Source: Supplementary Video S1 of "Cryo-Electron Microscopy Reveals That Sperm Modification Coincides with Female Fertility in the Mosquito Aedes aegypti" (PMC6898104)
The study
The authors examine sperm structure by cryo-electron microscopy, sperm activity by light microscopy, and female egg laying and fertility at different times after mating.

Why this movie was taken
It illustrates the sperm activity assay. Females (Thai strain) mated during a one-hour period; later, their spermathecae (a set of three rigid, rounded sperm storage capsules) were dissected into saline under a coverslip. The largest (medial) capsule was cracked by wicking away saline so that the coverslip pressed on it. Imaging is dark-field, 200x total magnification, with no fluorescent marker. Three panels, side by side: 2, 6 and 18 hpm (hours post-mating, printed below each). These are times of dissection, not a running clock. In the assay, recording ran for 2 min from cracking; the playback speed of this file is not stated, and no clock or scale bar is visible in the frames supplied. The two small pink-rimmed objects in the middle panel are not identified.

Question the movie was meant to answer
How do sperm behave when the medial spermatheca is opened, and does this differ with time since mating?

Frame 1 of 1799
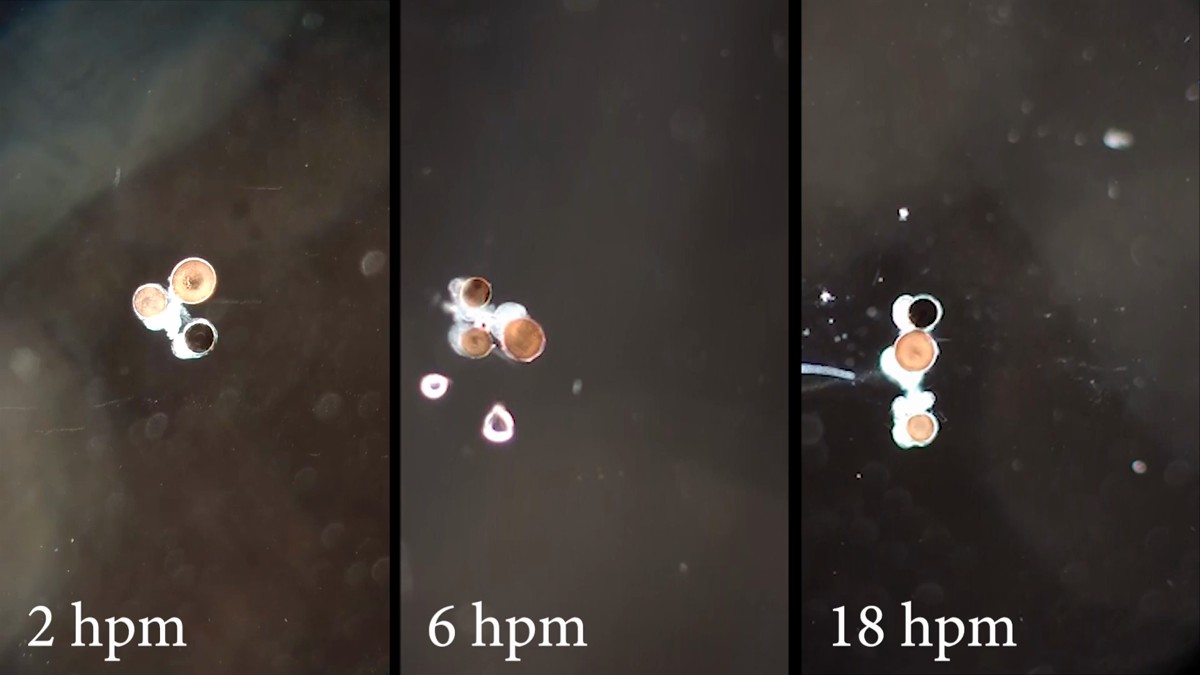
The spermathecae are the female's long-term sperm bank: three sclerotized cuticular capsules, one larger medial and two smaller lateral, each normally linked by a duct to the reproductive tract and served by gland cells. From other work, *Aedes aegypti* sperm move from the bursa, where the male deposits semen, into these capsules within minutes of mating and remain there to fertilize eggs over successive batches. Each sperm is a long, thread-like cell driven by its flagellum. The assay asks whether hours in storage change how those flagella behave, by breaking the medial capsule and releasing its sperm into saline.

At this moment all three medial capsules appear intact, with smooth round outlines and no plume of sperm outside. At 2 and 18 hpm, the medial capsule and one lateral glow with light scattered from inside, consistent with packed sperm, while the other lateral is dark and probably holds few or none. That fits the common pattern of filling the medial and only one lateral capsule. At 6 hpm the difference between the laterals is less clear. The strongly scattering tissue clinging to the capsules is probably gland, duct and attached remnants. Motility cannot be judged from one still frame.

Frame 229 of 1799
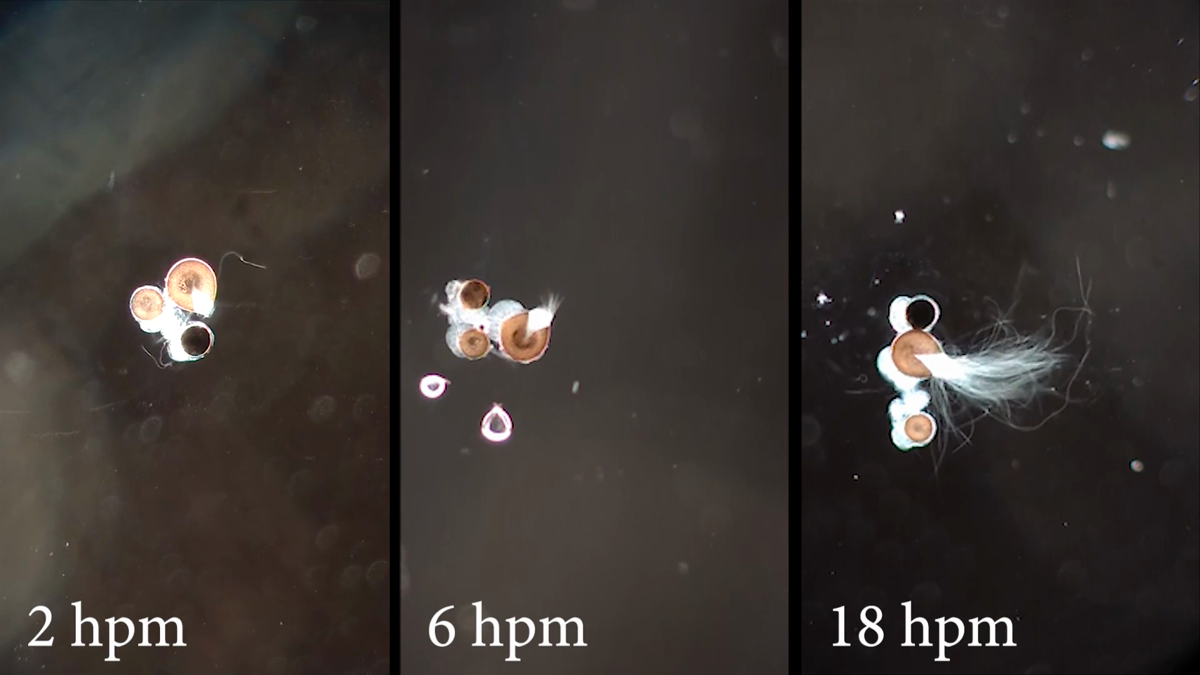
The stored sperm now leave the capsules very differently in the three females. All three medial capsules split at the same point, between frames 85 and 97, so the three recordings have evidently been lined up on the moment of cracking. Each shows a bright wedge where the sperm mass is exposed through the broken cuticle, which confirms that they were packed with sperm. At 18 hpm sperm pour out at once, first as a small tuft and then as a broad fan. Their flagella arc and change position from moment to moment, and a few long threads now lie beyond the main plume. At 6 hpm only a short tuft of sperm protrudes. At 2 hpm the mass stays at the crack, although one long thread slides out early, bending as it goes, and settles in an arc beside the medial capsule; a few others lie near the dark lateral.

Coverslip pressure probably starts the outflow, and crack size could affect it. But the shifting, curling threads at 18 hpm suggest that active flagellar beating helps sperm spread. Sperm stored longer may therefore be more motile, or less tightly held together, perhaps through exposure to female secretions; one capsule per time cannot settle this.

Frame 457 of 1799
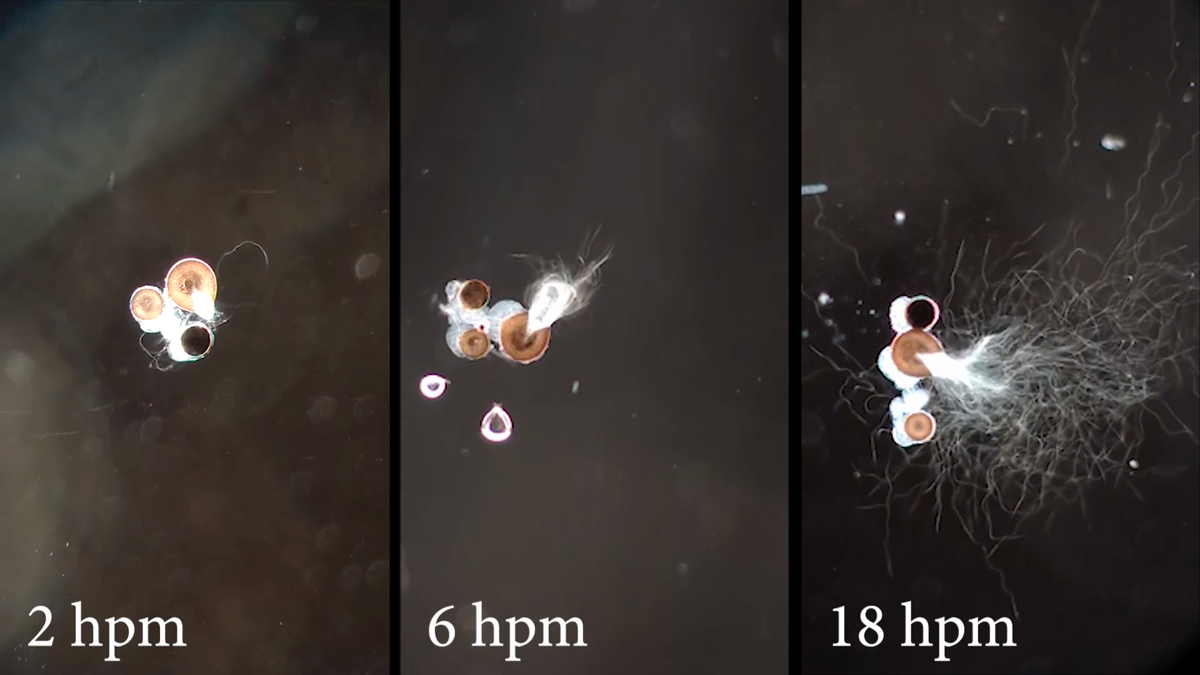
At 18 hpm the sperm change from a cohesive bundle into a cloud of individually swimming cells. The parallel fan frays first at its tip and edges, then sperm peel away as separate, wavy threads that cross one another and spread in many directions, some back past the capsules. A jet from the crack would carry cells mainly away from the capsule, so spread in all these directions fits propulsion by beating flagella better than outflow alone. The bright specks among the sperm stay exactly in place, but they are probably stuck to the glass and so cannot report flow. More sperm still emerge from the crack, where the dense remainder has split into two tufts.

At 6 hpm the sperm mass slides out slowly, then bulges into a compact lobe with a fringe of short, curving threads. Pressure probably pushes out the lobe, while flagellar activity may loosen its margin. At 2 hpm most sperm remain held at the crack. A few short, curved ends now poke out beside the dark lateral, and the long protruding thread slowly changes its bend, which could be weak beating or drift. Sperm at the earlier times are therefore probably less active, more tightly bound together, or both.

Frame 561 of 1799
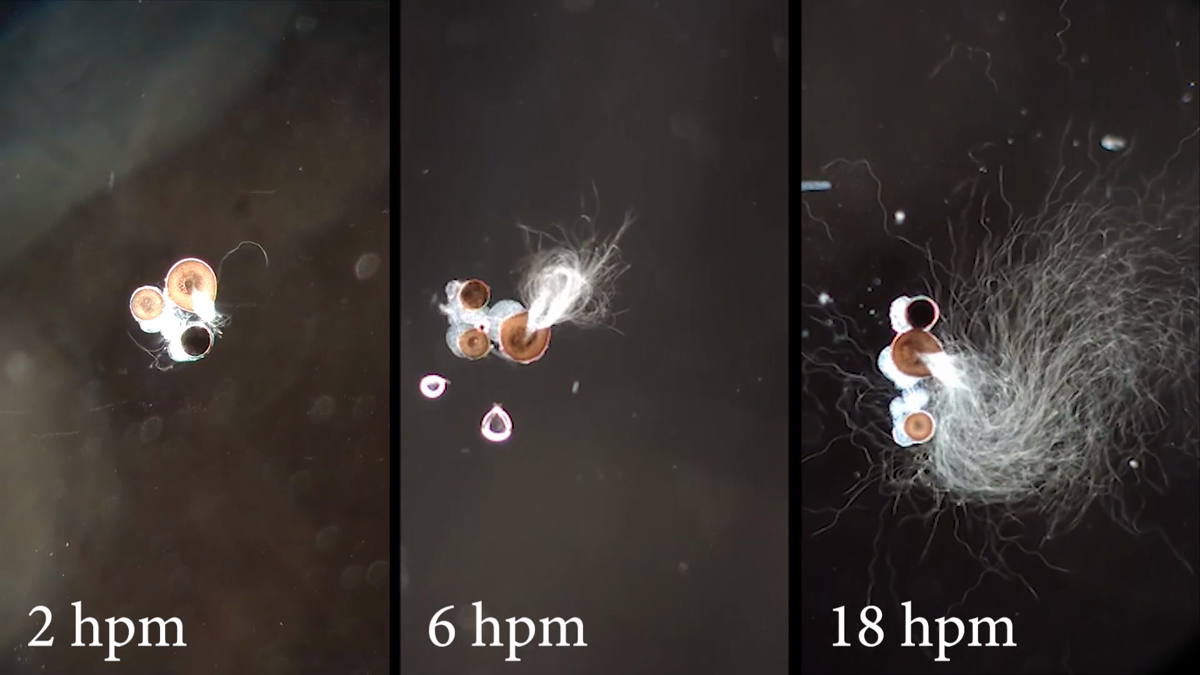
At 18 hpm the escaping sperm now move as a crowd. The two tufts merge into one stream, which swings toward the far, sperm-filled lateral capsule and then curls outward into a broad swirl where neighbouring threads lie parallel. Local outflow from the crack could contribute, and nothing here tracks the saline itself. More likely, long beating flagella align by contact and by the fluid they push, as crowded ram sperm and simulated sperm suspensions do [PMC5908526]. The dense mass at the crack shrinks as the cloud grows, so the stored sperm are still emptying out.

At 6 hpm the compact lobe gradually loosens into looping strands with a wider fringe of curved threads, while its base stays anchored in the crack. This suggests that flagellar bending is beginning to work the bundle apart, more slowly than at 18 hpm. At 2 hpm the mass stays in place and the long protruding thread keeps its arc. The short fringe at the crack becomes slightly denser, however, and a looped thread beside the dark lateral slowly opens out, so these sperm are not wholly still.

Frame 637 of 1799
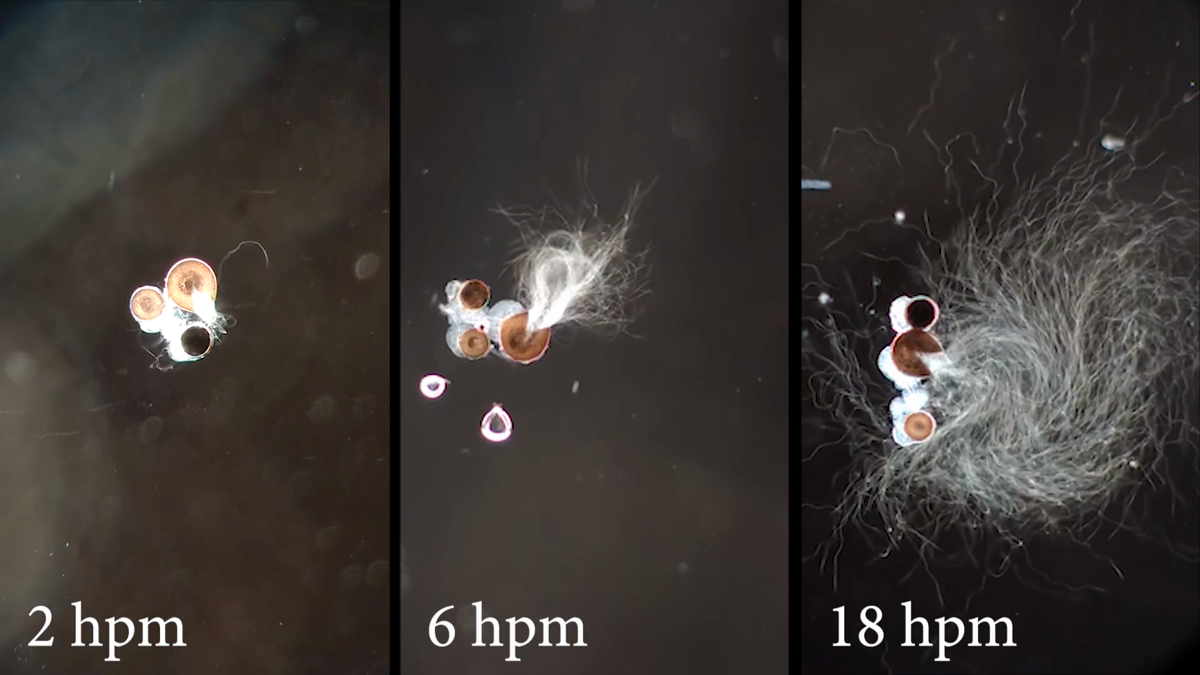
At 18 hpm the medial capsule is nearly spent: the dense sperm at its crack shrink to a thin, pale remnant while the crowd outside grows wider and more even. As they leave, the last sperm swing away from the filled lateral capsule and arc outward, joining threads that curve around a common centre near the crack. A pressure jet from a fixed crack would tend to hold its direction, so this turning fits collective swimming, with beating flagella probably steering one another by contact and local fluid drag. Other sperm stream past the filled lateral, which remains closed and full.

At 6 hpm the lobe opens into a clearer loop and its fringe lengthens, still rooted in the crack, so sperm are separating slowly. At 2 hpm the mass stays put and its fringe hardly grows, but short ends at the crack slowly change their curl and a thread near the dark lateral swings to a new position. An open capsule alone is therefore not enough to disperse these sperm quickly.

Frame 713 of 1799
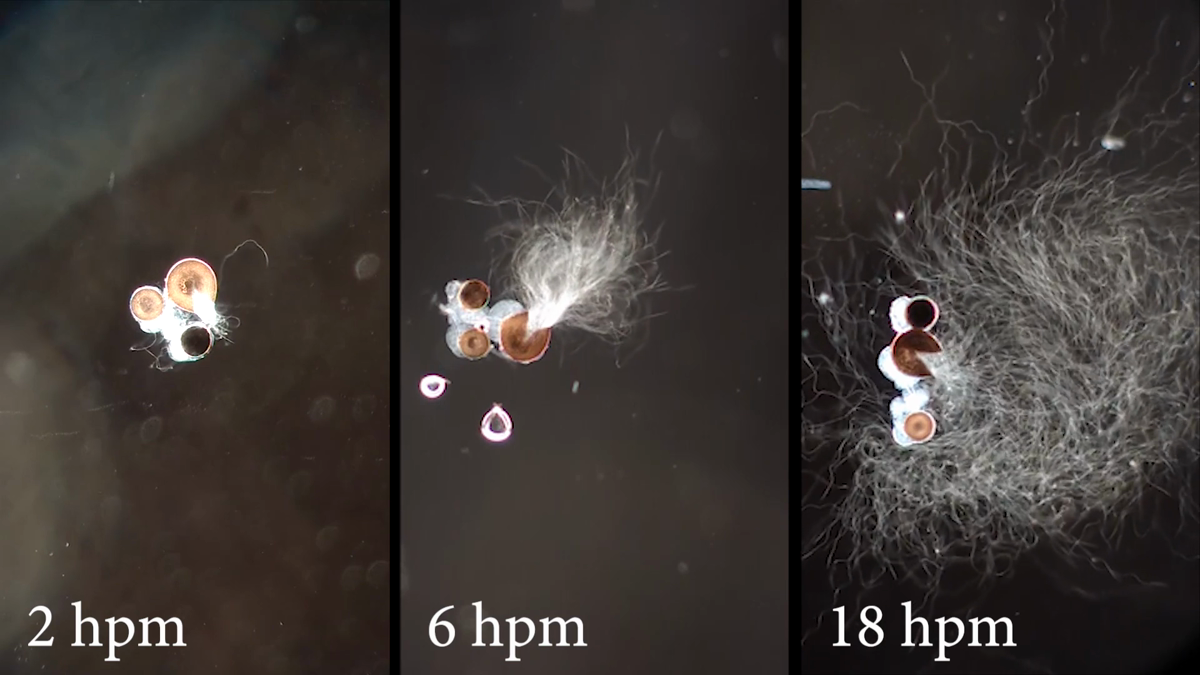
At 18 hpm the medial capsule has released nearly all its sperm, and the crowd is loosening. The stream from the crack thins to a short, sparse fringe, leaving the wedge almost clear. Neighbouring threads are less parallel than before, and near the filled lateral capsule they cross at many angles, but the outer cloud still curves around the region beside the crack, so the swirl is widening and losing order rather than vanishing. The sperm keep spreading, including around the filled lateral, although little is left to push them out, which strengthens the case for propulsion by their own flagella. Alignment probably fades because thinner crowding means fewer contacts between neighbours, although it falls along with the stream, so outflow may also have helped organize it.

At 6 hpm the loop unwinds, fastest near the end, into a splayed brush of more separate threads still rooted in the crack. The bundle is therefore loosening from within as well as at its margin, probably through flagellar bending. At 2 hpm the sperm stay rooted, but the fringe beside the dark lateral grows and its short threads splay and curl, so slow loosening is under way here too.

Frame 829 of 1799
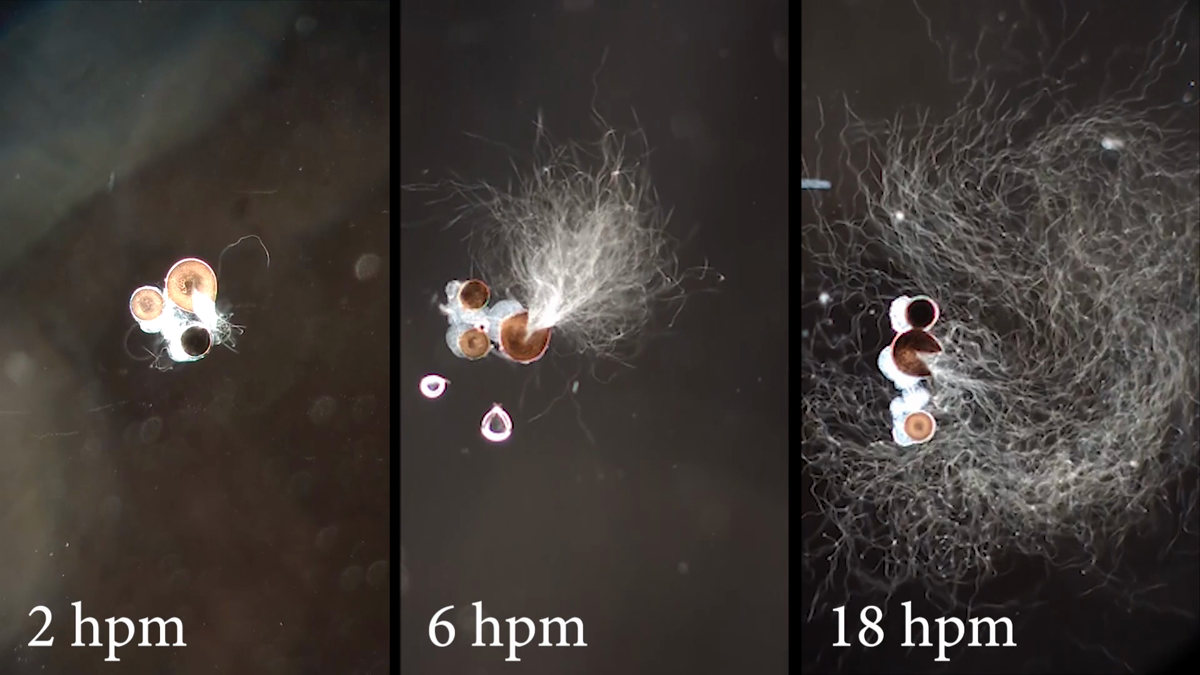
At 18 hpm the freed sperm spread into a broad, looser swirl, with threads curving around a thinner centre and gathering in an arc on the side away from the capsules. Neighbouring threads lie less parallel than in the last interval, so the crowd is still losing order as it widens. Yet the curve persists with only a small tuft emerging from the crack, which argues against outflow as its only organizer. Flagella probably keep steering one another through contact and shared fluid drag as the crowd thins. The last sperm at the crack lengthen into a splayed fringe whose free ends change direction repeatedly, as expected of beating flagella partly held at the crack.

At 6 hpm the brush opens into a wide, rounded fan with a more ragged margin. A few separate threads now lie beyond it, including on the opposite side of the capsule, so some sperm are probably swimming free while most remain rooted. At 2 hpm the fringe beside the dark lateral keeps growing and its ends recurl, but the sperm stay rooted and nothing swims clear, which widens the contrast between the three females.

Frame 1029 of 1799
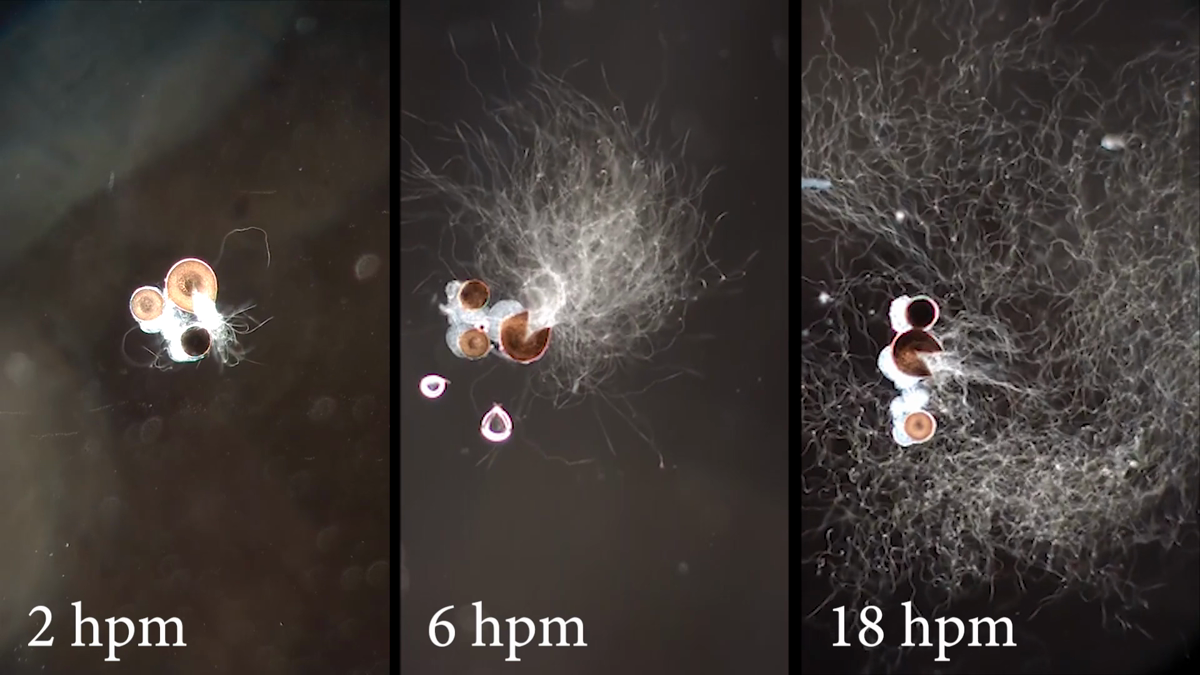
At 18 hpm the sperm disperse into a nearly field-wide population, and the swirl dissolves. The arc breaks into a mesh of sinuous threads crossing at all angles, while one parallel stream persists past the dark lateral capsule, narrowing and then fading. Crowd order has therefore declined step by step as the sperm spread, probably because thinning leaves fewer contacts between neighbours. The few sperm left at the crack stay rooted but repeatedly splay, divide into strands and regroup, which suggests that their flagella keep beating without a strong outflow.

At 6 hpm the fan expands and becomes more open, and more single threads reach past the capsule on its far side. Near the crack, its base curls into a bright loop, probably because sperm still bundled there bend while held at one end.

At 2 hpm the loosening becomes plain: threads outside the capsule increase by about half over the interval, fanning out past the dark lateral with ends that lengthen and curl. The long thread beside the medial capsule also changes from a smooth arc to a squarer hook. Drift could move one thread, but not so many in different directions, so weak beating is now likely, although the main mass stays put.

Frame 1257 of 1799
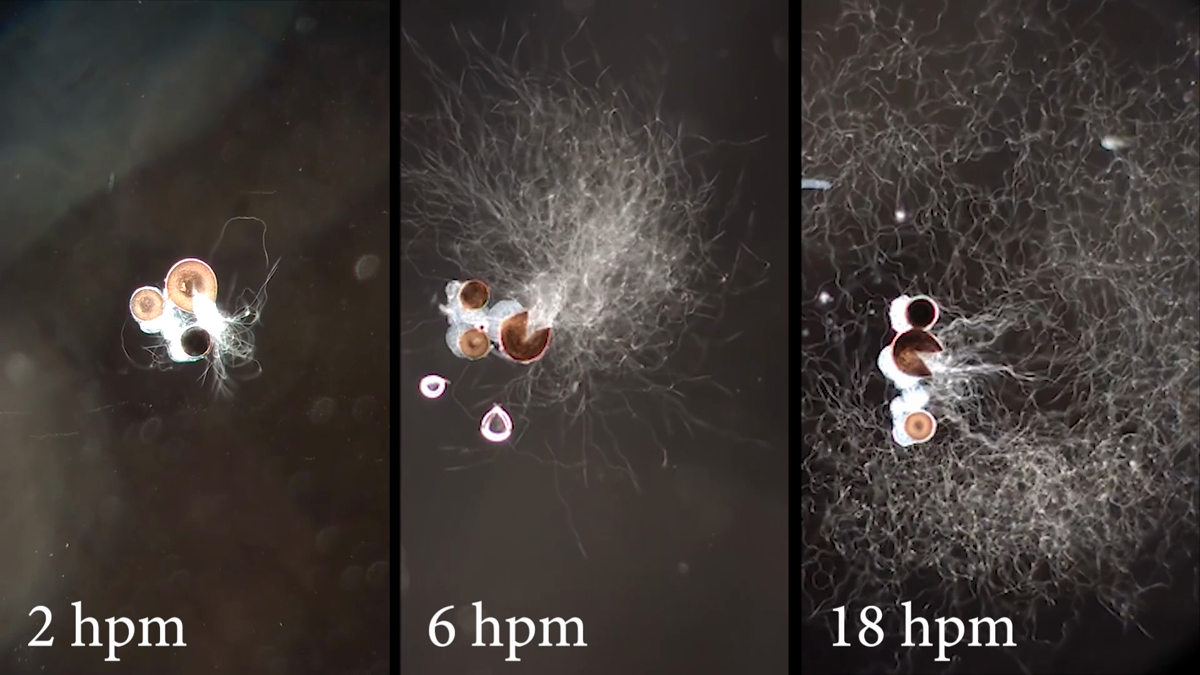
At 2 hpm the sperm go on loosening steadily. Threads outside the capsule increase by about two thirds, spread evenly over the interval: several extend from the crack alongside the medial capsule toward the hooked thread, and a tuft splays past the dark lateral, its ends curling as it lengthens. Weak flagellar activity fits this gradual growth better than drift or a sudden renewal of coverslip pressure, although a slow pressure change could still contribute. Most of the mass remains in place, so these sperm may be slow to activate or separate rather than incapable of it.

At 6 hpm the curled base fades gradually, and the fan spreads around the medial capsule, with more single threads on its far side. The bound core is therefore probably coming apart into free sperm.

At 18 hpm the free sperm remain a randomly oriented mesh, densest beyond the filled lateral, and the stream past the dark lateral is gone. The sperm still held near the crack form separate tufts that bend, curl and straighten without leaving, which supports sustained beating after outflow has largely ended.

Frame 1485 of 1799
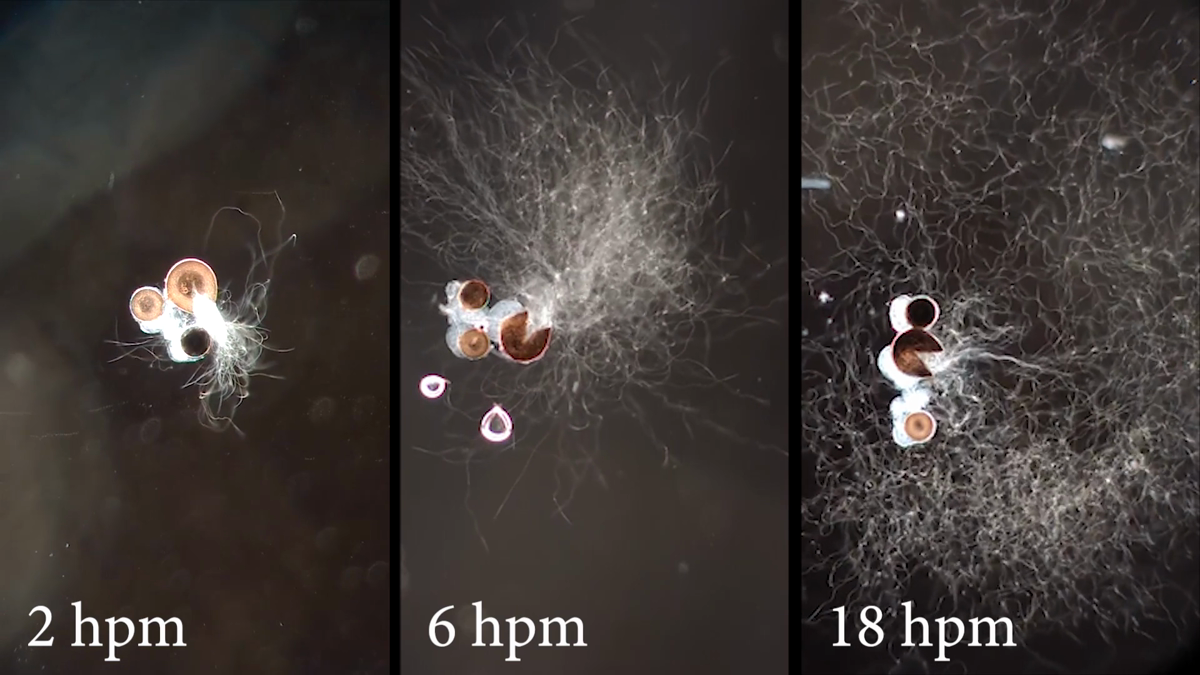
At 2 hpm the sperm keep loosening at the same pace. The fringe past the dark lateral lengthens and its free ends curl back. Other threads spread out on the lateral's opposite side, and the hooked thread changes its bend again. A pressure push should drive threads mainly outward from the crack, so this splaying in several directions makes weak flagellar beating more likely. Even so, nearly all these sperm stay rooted, as at 6 hpm earlier, so they may be following a similar sequence more slowly.

At 6 hpm the dense strand at the crack thins and its sperm spread into a more even fan, with more long threads beyond the capsules. The bound core is nearly dissolved.

At 18 hpm the free sperm stay a disordered mesh, and some drift into the clearing near the crack. The tethered tufts still curl and straighten without leaving, so they are probably snagged or entangled rather than immotile.

